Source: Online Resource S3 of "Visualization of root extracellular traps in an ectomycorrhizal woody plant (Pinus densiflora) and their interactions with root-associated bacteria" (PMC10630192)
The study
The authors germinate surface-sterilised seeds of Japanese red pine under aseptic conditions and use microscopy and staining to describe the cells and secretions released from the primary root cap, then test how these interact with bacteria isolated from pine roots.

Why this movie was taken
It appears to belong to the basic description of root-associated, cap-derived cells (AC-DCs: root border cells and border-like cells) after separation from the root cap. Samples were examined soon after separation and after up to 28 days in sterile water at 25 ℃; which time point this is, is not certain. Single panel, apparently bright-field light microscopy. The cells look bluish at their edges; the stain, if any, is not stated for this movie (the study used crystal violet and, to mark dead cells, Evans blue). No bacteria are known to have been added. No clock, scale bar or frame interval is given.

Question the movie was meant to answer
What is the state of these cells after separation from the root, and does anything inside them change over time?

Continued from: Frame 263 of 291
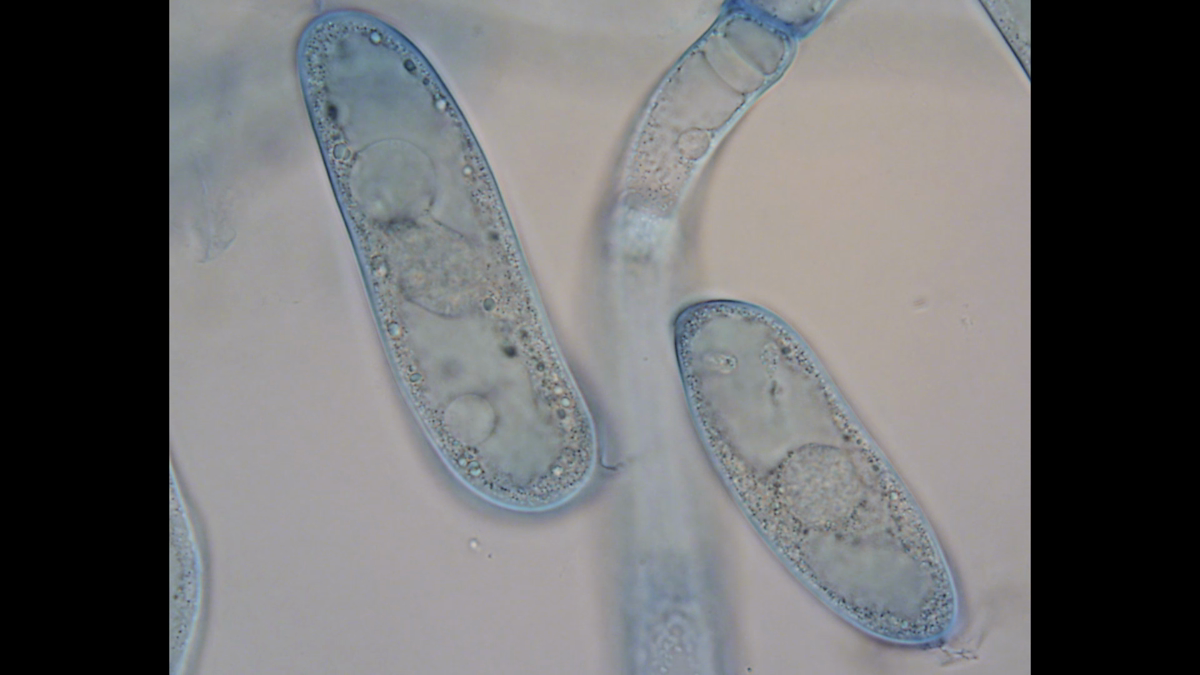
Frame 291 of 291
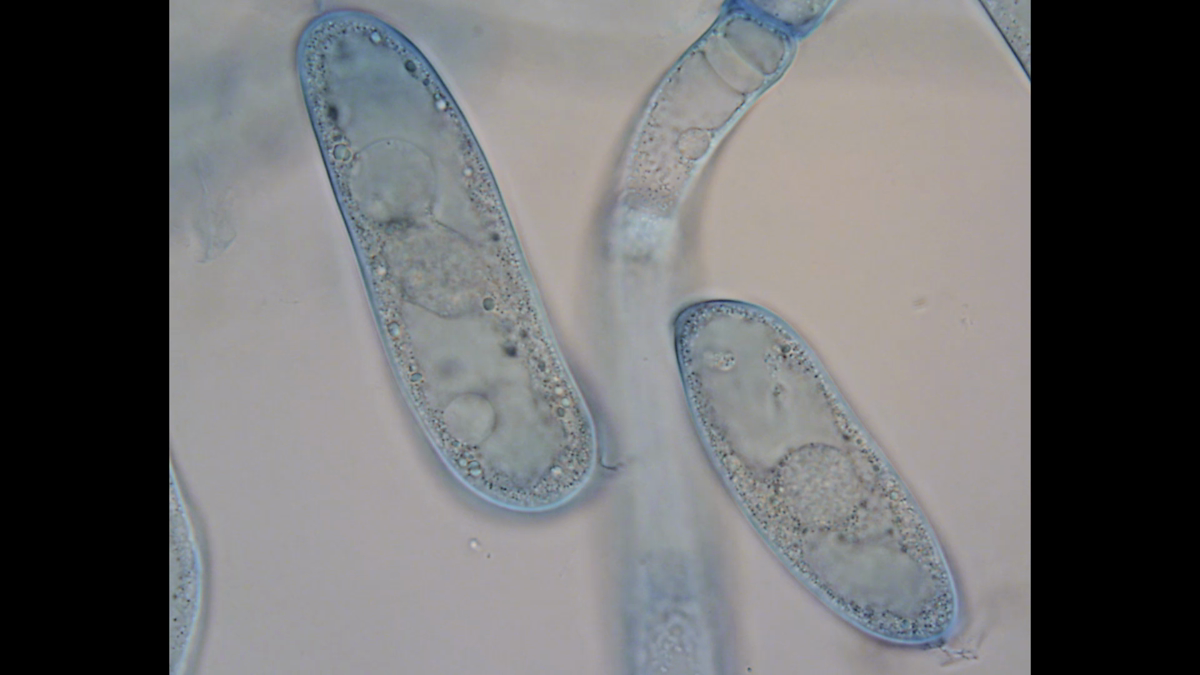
The shed cells end the movie still moving small granules inside a preserved layout. In the shorter cell, dark granules show close under the dark peripheral body, and the paler cluster at the strand's far end persists beside it. The middle clump looks a little looser but is partly out of focus, so I cannot say that material has passed from the strand into the wall-lining cytoplasm. The detached cluster stays elongated, with most of its granules at one end. Along the flank of the presumed nucleus, granules still slip in the direction seen before, while the average drift of the wall-lining cytoplasm is now weak.

In the longer cell, the dark-rimmed vesicle beside the presumed nucleus, the large spheres and the nearby strand all persist, with fine granular jitter around them.

Overall, the movie shows intact walls, wall-lining cytoplasm and compartments, without plasmolysis or collapse. Most granules wander as if diffusing, but a few run repeatedly in one direction along narrow lanes. That makes slow actin-based transport in living cells the best reading. It is not proof, because passive flow could contribute; Evans blue exclusion and an actin or metabolic inhibitor would decide.

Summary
Shed root-cap cells live apart from the root on their own reserves. In these two, a granule-rich cytoplasm lines the wall, large vacuoles fill most of the volume, and a central granular body is probably the nucleus. Strands crossing the vacuole could carry organelles along actin.

Most granules jitter throughout, and tracked over time they wander much as diffusion would make them. Through frame 16 nothing else was resolved. From then on a few granules ran one way along narrow lanes: up the inner edge of the longer cell's cytoplasm toward its nucleus (about frames 13 to 33, 58 to 136 and later), and down the flank of the shorter cell's nucleus (clearest at frames 190 to 270). On average, granules on opposite flanks drifted in opposite directions in both cells, but weakly and unevenly.

The shorter cell's beaded strand swung sideways. Its far end reached a dark peripheral body by about frame 118 and stayed, while its middle kept edging over to the end. Its nuclear half blurred and was lost from focus. The kymograph shows a steady wall and a peripheral body that shifts only slightly; the late band is the strand's middle swinging toward the sampled line.

Neither cell plasmolysed or collapsed. Without a clock or scale, no real speeds can be given.

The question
The movie largely answers this. The two cells are structurally intact after separation: walls, wall-lining cytoplasm and large compartments persist from frame 1 to 291. Their interiors do change, while walls and surroundings stay still to within a small fraction of a granule's width, so cell drift cannot explain it.

Whether the cells are alive is not proved, but the evidence leans that way. Repeated single-file travel in one direction, beside granules that only jiggle, is hard to get from diffusion or focus change. In other plant cells such straight runs are read as myosin-driven steps along actin (PMC13680970). A passive flow shared by both cells, for example from lamp heating, is not excluded. I saw no rapid streaming. Age after separation is unknown, so the movie cannot show how long this state lasts; in other species such cells stay viable for days to weeks (PMC7154840).

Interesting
1. The one-way lanes lie at the inner edge of the cytoplasm, against the vacuole or the nucleus, and successive granules use the same path. I am fairly sure of the movement, less of its cause. Latrunculin or an energy poison should stop the lanes but leave thermal jitter; fixed cells would show whether passive flow alone can do it.

2. The longer cell has smooth spheres that seem to lie within its vacuole, and granules slide along their rims. One crept slowly along the large sphere until it faded near frame 190; another ran along the lower sphere at about frames 28 to 45 and then stayed for over 100 frames. The rims could be infolded tonoplast carrying thin cytoplasm, or the edges of separate vacuoles. Tonoplast dye and confocal stacks would decide. The dark-rimmed vesicle beside the nucleus, conspicuous late in the movie, was there from frame 1 and went from bright to dark in place, which is a change of depth.

3. Fine material clings to a strongly stained tip of the shorter cell throughout. It could be secreted mucilage, extracellular DNA or an old attachment remnant; I am unsure. Pectin and DNA stains, with DNase, could identify it.

